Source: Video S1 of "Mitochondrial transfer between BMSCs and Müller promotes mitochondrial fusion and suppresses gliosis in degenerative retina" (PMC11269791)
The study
The authors coculture primary rat BMSCs with primary rat Müller glia, with or without rotenone (mitochondrial complex I inhibitor) damage to the Müller cells, and also test isolated BMSC mitochondria on Müller cells and in the retinas of rats with retinal degeneration.

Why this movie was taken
It is the real-time imaging that accompanies the direct coculture experiment (1:1 ratio). Müller cell mitochondria carry Mito-RFP (shown magenta) and BMSC mitochondria carry Mito-GFP (green), both delivered by lentivirus with a COX8 targeting sequence. Single panel, merged colours. The methods give imaging after 24 h of coculture, on a live-cell system or confocal microscope. Whether these Müller cells received rotenone is not stated. Frame interval, duration and scale are not given.

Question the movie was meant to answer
Do mitochondria move between BMSCs and Müller cells in direct coculture, and if so, where and in which direction?

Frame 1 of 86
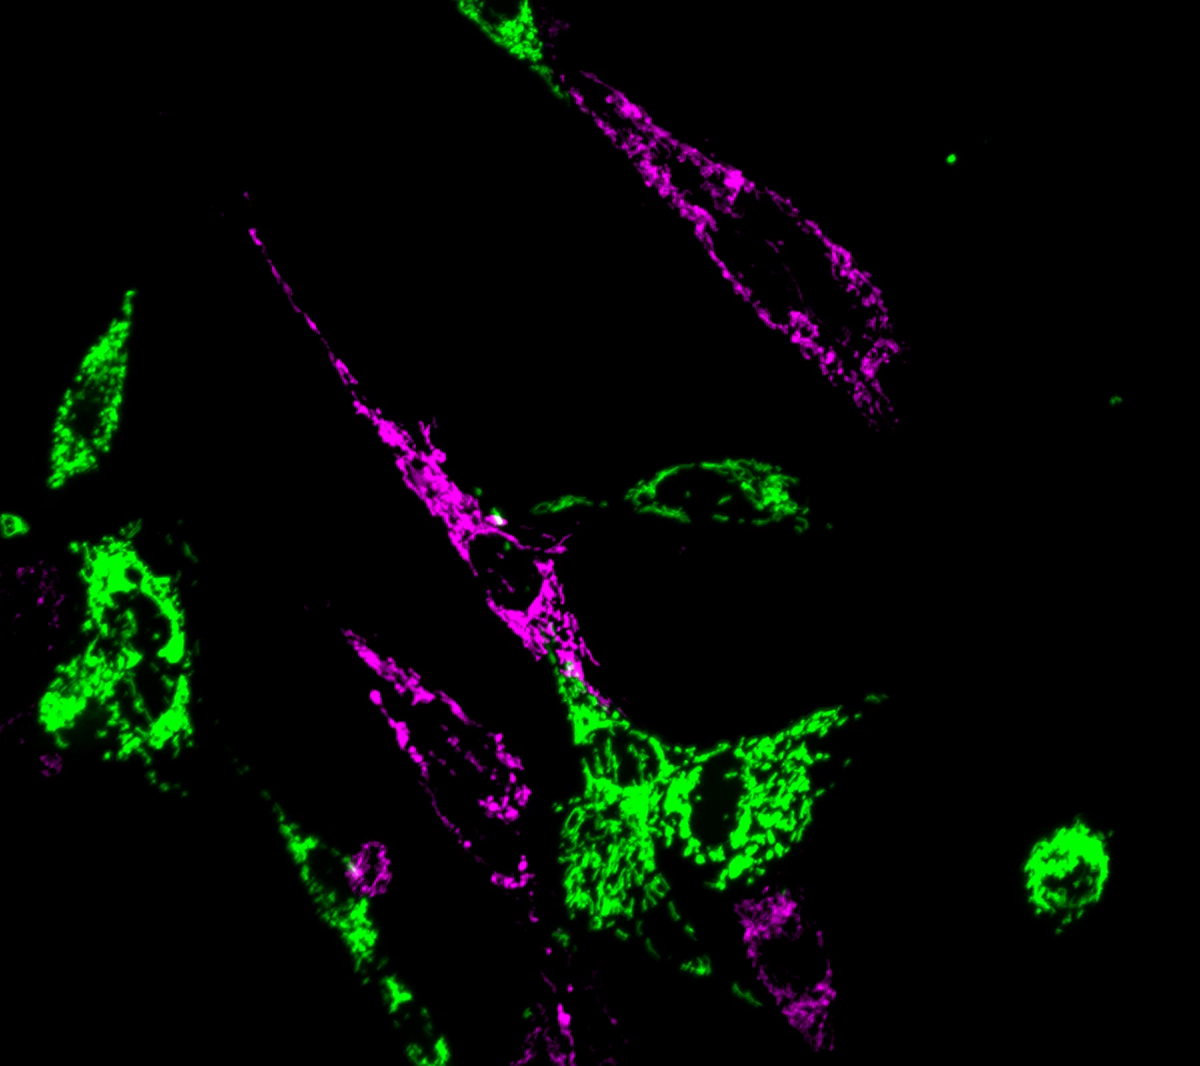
Two cell types share this dish: retinal Müller glia, whose mitochondria carry Mito-RFP, and bone marrow stromal cells (BMSCs), whose mitochondria carry Mito-GFP. The COX8 sequence sends each protein to the mitochondrial matrix, so each organelle keeps its donor's label if it changes cells. Mitochondria normally travel along microtubules, fuse and divide within one cell. In other systems, stromal cells also pass them to neighbours through tunnelling nanotubes, as to several ocular cell types (PMC7330858), or through vesicles and connexin-43 contacts (PMC10299354). The movie asks whether that happens here, and in which direction.

After about a day together, the cells are already touching. The central Müller cell packs a dense mitochondrial network around its dark nucleus and along a thin process, while its opposite end meets a BMSC whose mitochondria reach into the contact. Both labels coincide there, and two thin Mito-GFP rods, the nearer one long and the farther one short, lie within the Müller network between the contact and the nucleus. Smaller Mito-GFP bodies lie beside and apparently over the nucleus. Some transfer may therefore predate this frame, but plasma membranes are unlabelled, so a BMSC process over or under the Müller cell would look the same. Neighbouring Müller cells have sparser, more broken-up mitochondria, possibly from stress, though rotenone treatment is unknown.

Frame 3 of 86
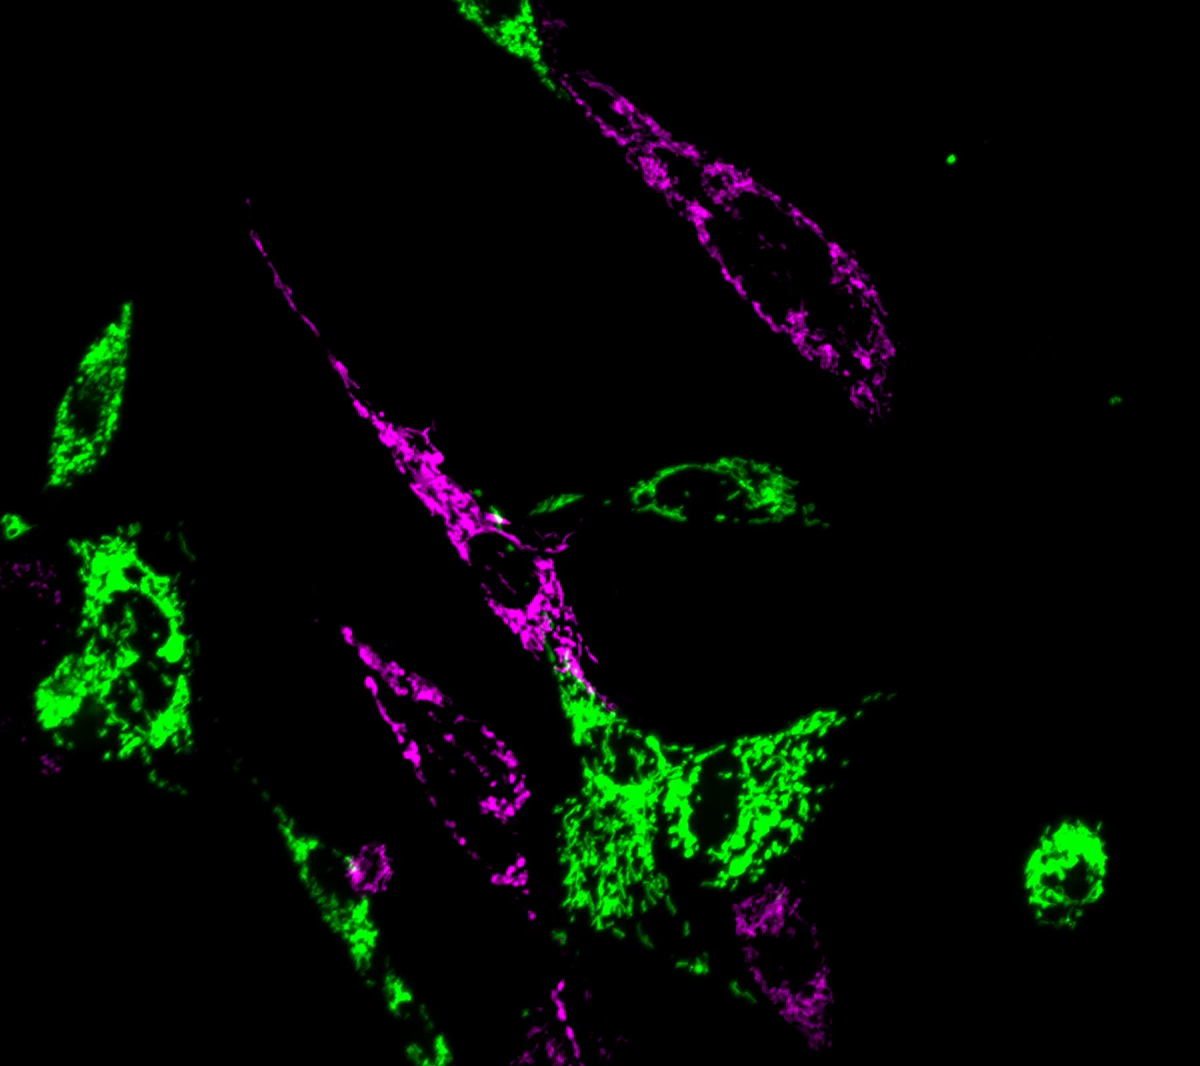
A single short Mito-GFP mitochondrion is moving through the central Müller cell's territory toward its nucleus. Already separate from the BMSC tip in frame 1, it advances about three-quarters of its own length by frame 2, passing beyond the far end of the longer Mito-GFP rod, then holds in frame 3. The Müller mitochondria around it and the longer rod barely shift, so it is not carried along by the cell; motor-driven transport on microtubules is likely. Its compartment is unknown: it could be inside the Müller cell, or in a BMSC process lying over or under it.

At the main contact, the two labels also coincide in a second patch along the margin, nearer the BMSC body. Mito-RFP mitochondria already lay beside the BMSC process there, so the two populations have probably moved closer or overlapped more. The double-labelled site beside the Müller nucleus stays put, as does a Mito-GFP spot over the nucleus, so neither is passing debris.

The upper Müller cell opens a dense clump above its nucleus into a looser mesh, probably by short-range transport with some fusion and division.

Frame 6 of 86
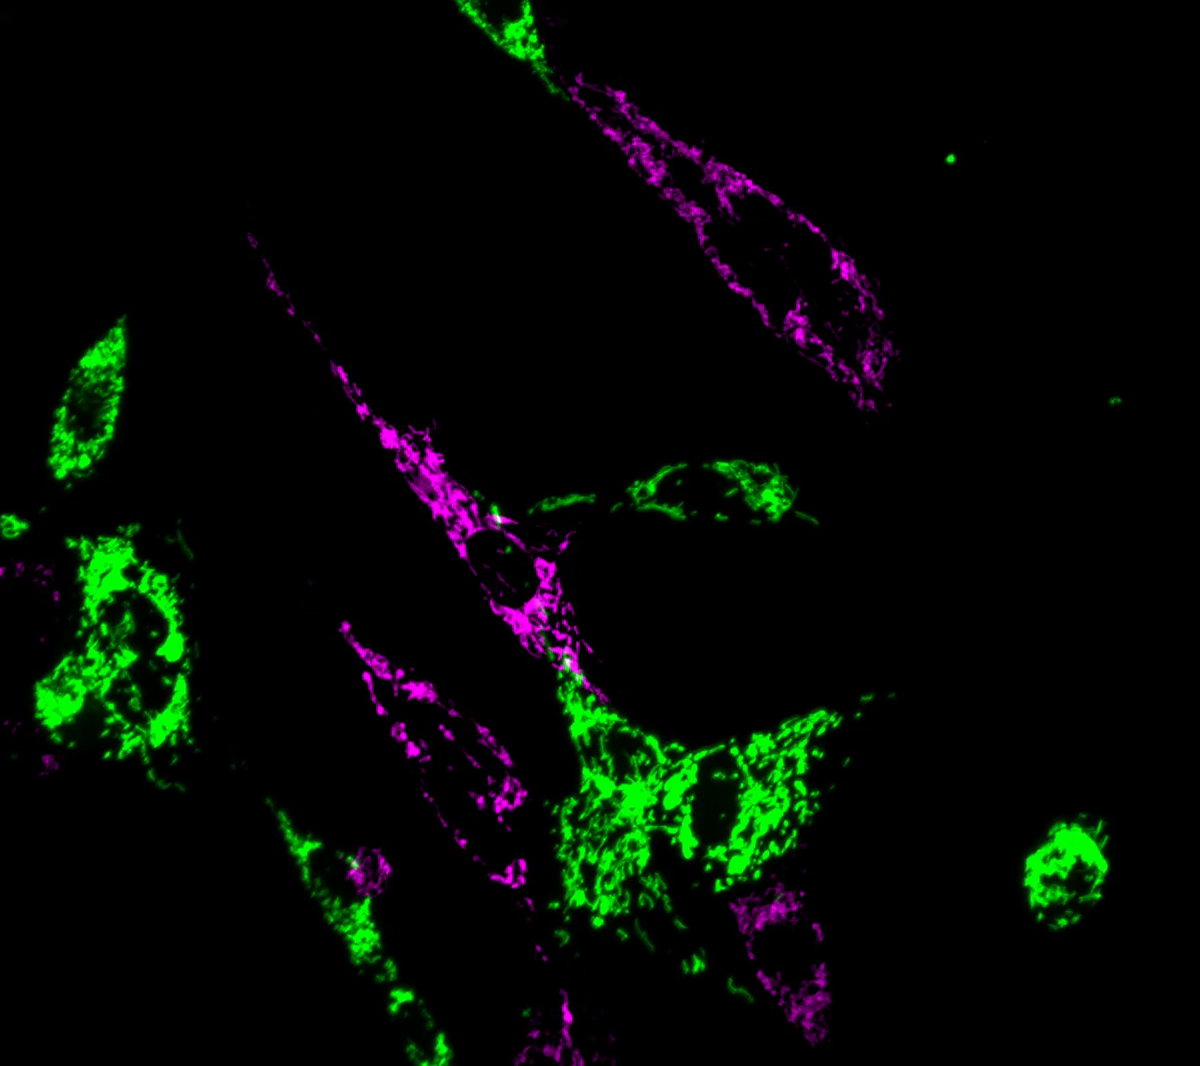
The short Mito-GFP mitochondrion inside the central Müller cell's territory pauses and then moves again. It holds its place through frame 5 and by frame 6 has advanced about half its own length toward the nucleus, while the longer Mito-GFP rod behind it stays. Stop-and-go travel of this kind is typical of motor-driven transport. It keeps its size and its label stays distinct, so nothing suggests that it has fused with Müller mitochondria.

At the main contact, the second double-labelled patch, nearer the BMSC body, fades and the Mito-RFP strand there is left single-labelled, while coincidence persists in a compact spot at the tip of the BMSC process. The second patch was therefore probably mitochondria passing close together, since matrix mixing by fusion should not come apart so quickly.

Mito-RFP dims steadily in this interval while Mito-GFP does not, which fits bleaching and explains part of the sparser look of the central Müller cell's distal process. The double-labelled site beside its nucleus stays put. The BMSC to its side keeps an elongated mitochondrion in a process aimed at that spot, so an extension of this cell could be its source.

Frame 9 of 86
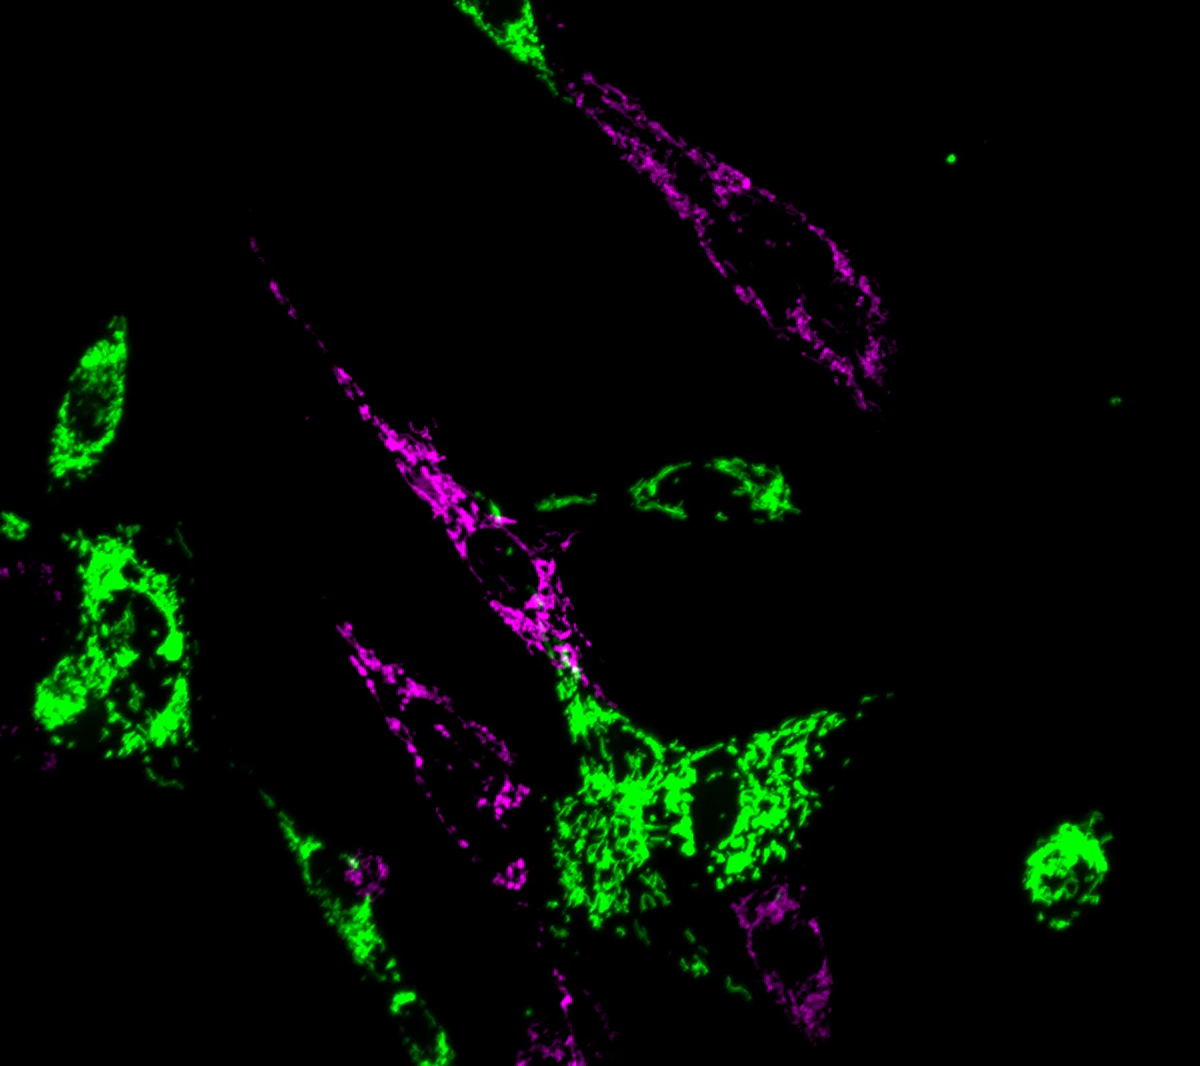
The short Mito-GFP mitochondrion reaches the edge of the central Müller cell's nucleus that faces the main contact. It moves about half its own length between frames 6 and 9, and since frame 1 it can be followed step by step through the Müller territory without changing size. Its arrival makes the double-labelled site here: Müller mitochondria cover most of it by frame 9, but the two labels do not share one shape, so crossing or stacking fits better than fusion. This is the clearest sign so far of a BMSC mitochondrion travelling deep into the Müller territory, inside that cell or inside a BMSC process laid along it.

At the contact, overlap grows from a compact spot into a short chain reaching back toward the BMSC, and a new thin Mito-GFP extension projects from the BMSC tip into the Müller network from frame 7, perhaps the start of a second advance.

The side BMSC draws in mitochondria from its far end, while the mitochondrion aimed at the Müller cell does not advance, so this process delivers nothing visible. The neighbouring Müller cell disperses some clumps into finer strands.

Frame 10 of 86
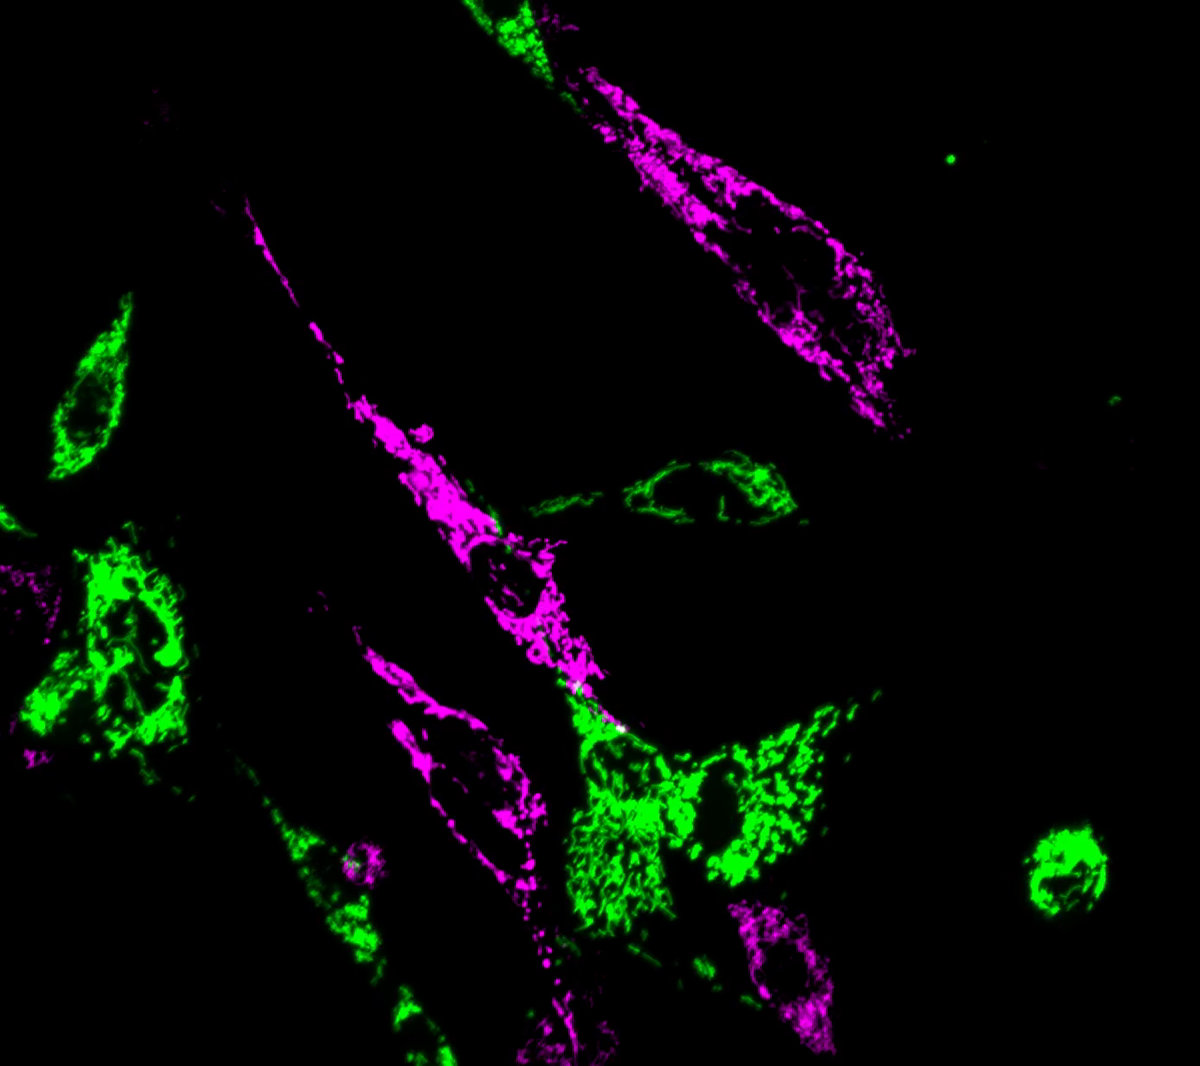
The recording breaks here: the cells do not make this change in one continuous step. Between frames 9 and 10 every cell shifts at once, by about three times the usual frame-to-frame change, and Mito-RFP becomes nearly twice as bright overall while Mito-GFP stays level. Mito-RFP had been fading steadily, so the film has most likely jumped back to an earlier, less bleached moment. Differences across the break are therefore not retraction, dispersal or new mitochondria.

In frame 10 a Müller strand runs along the BMSC margin and ends in a compact double-labelled spot, with a second spot at the tip of the BMSC process. One long Mito-GFP rod lies in the Müller network beyond that tip, but the short mitochondrion that had reached the nuclear edge is absent. If this is an earlier moment, that organelle had not yet entered the Müller territory.

Beside the nucleus, a Mito-GFP body is present but mostly single-labelled, so it was there before Müller mitochondria came to overlie it. The side BMSC's mitochondrion lies stretched toward it, with a gap between them.

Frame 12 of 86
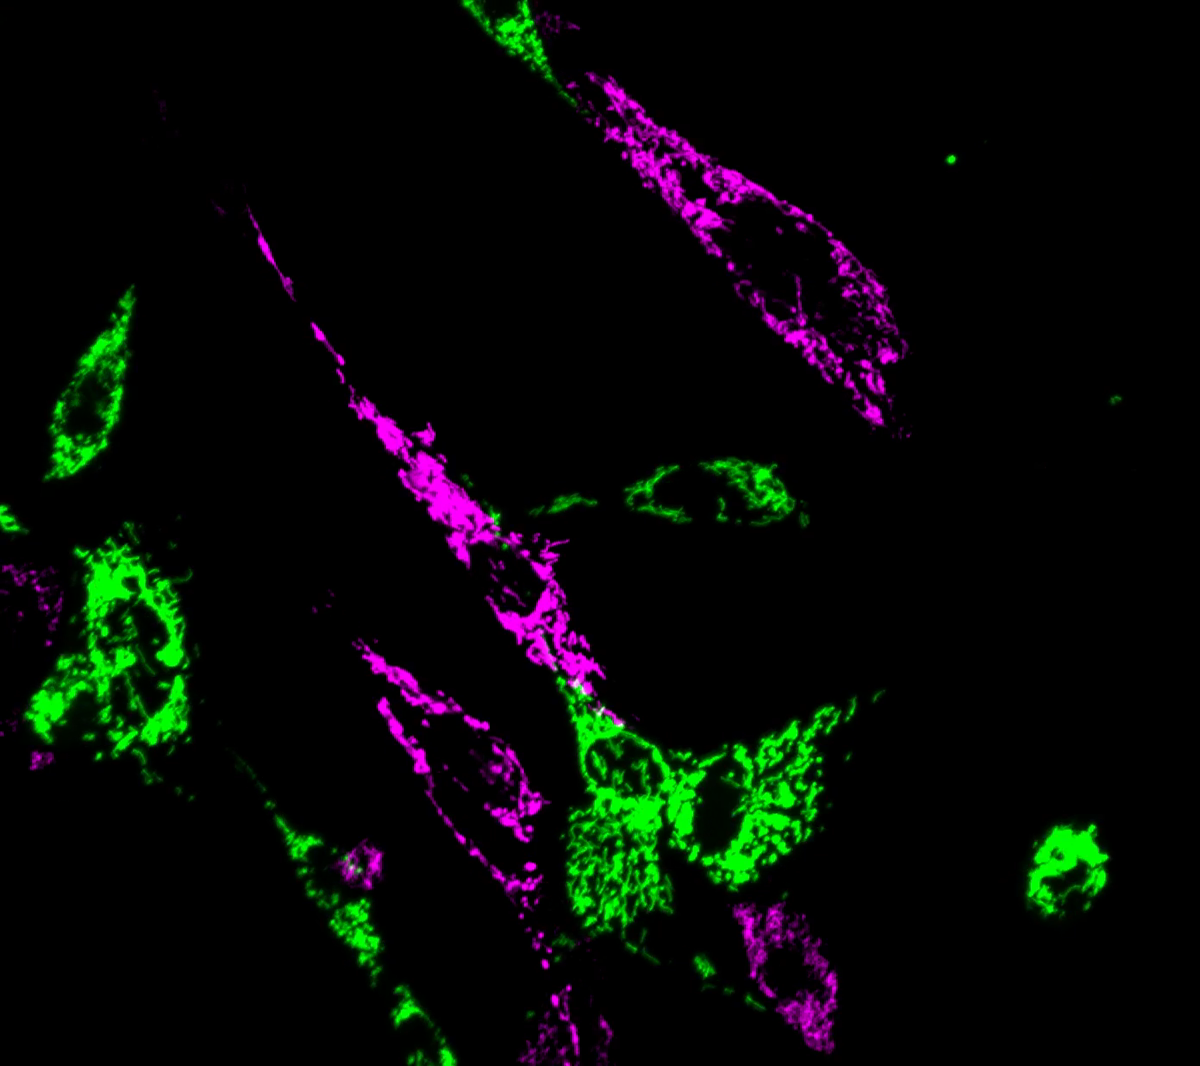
The contact between the central Müller cell and the BMSC gains a third double-labelled site. It appears between the two existing spots and strengthens, while the spot farther along the BMSC margin shrinks. All three lie along the Müller strand that follows this margin, so coincidence is spreading along a shared border, not advancing into either cell. Mitochondria on the two sides probably slide into and out of register, though one shuttling within the strand, or an exchanged organelle, would look similar.

Mito-GFP beside the Müller nucleus stands out a little more but stays in place. The side BMSC's mitochondrion contracts into a shorter, thicker form without approaching it, so no supply route is seen. A small Müller cell or fragment beside another, elongated BMSC also carries Mito-GFP spots within its outline, already present at the start of this interval; uptake or overlap could explain them.

The neighbouring Müller cell's peripheral mitochondria separate into more discrete pieces, which fits fission or dispersal along its processes; stress remains only a guess.

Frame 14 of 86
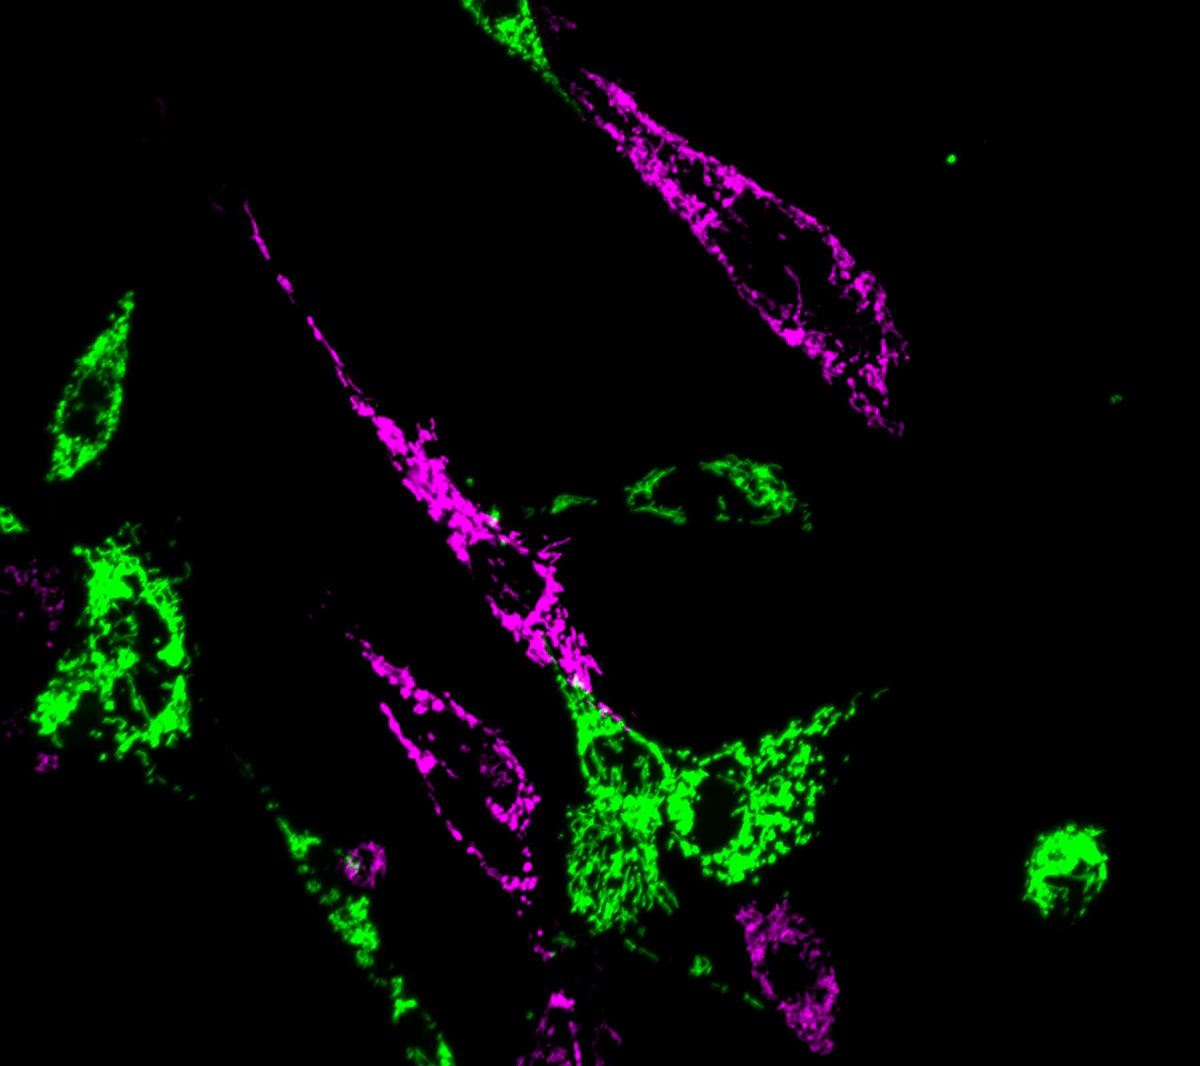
The contact between the central Müller cell and the BMSC loses most of its chain of double labelling. The site at the BMSC tip persists and becomes more compact, while those along the margin shrink as the Müller strand thins. This favours mitochondria sliding past one another along the border; the tip site remains the better candidate for a shared organelle, though stacked processes could also hold it there. The long Mito-GFP rod beyond the tip stays where it is.

Beside the Müller nucleus, the Mito-GFP spot becomes double-labelled. Mito-RFP over it more than doubles while its Mito-GFP and position barely change, so Müller mitochondria have moved over or against a resident organelle; nothing has been delivered. A faint Mito-GFP speck now lies between this site and the side BMSC's mitochondrion; it could be a detached piece or part of an unlabelled process, but it has not reached the Müller cell.

The small Müller cell or fragment tightens into a ring and keeps its Mito-GFP spots, suggesting rounding or stress. The neighbouring Müller cell's trailing mitochondria thin out, probably by transport or process retraction.

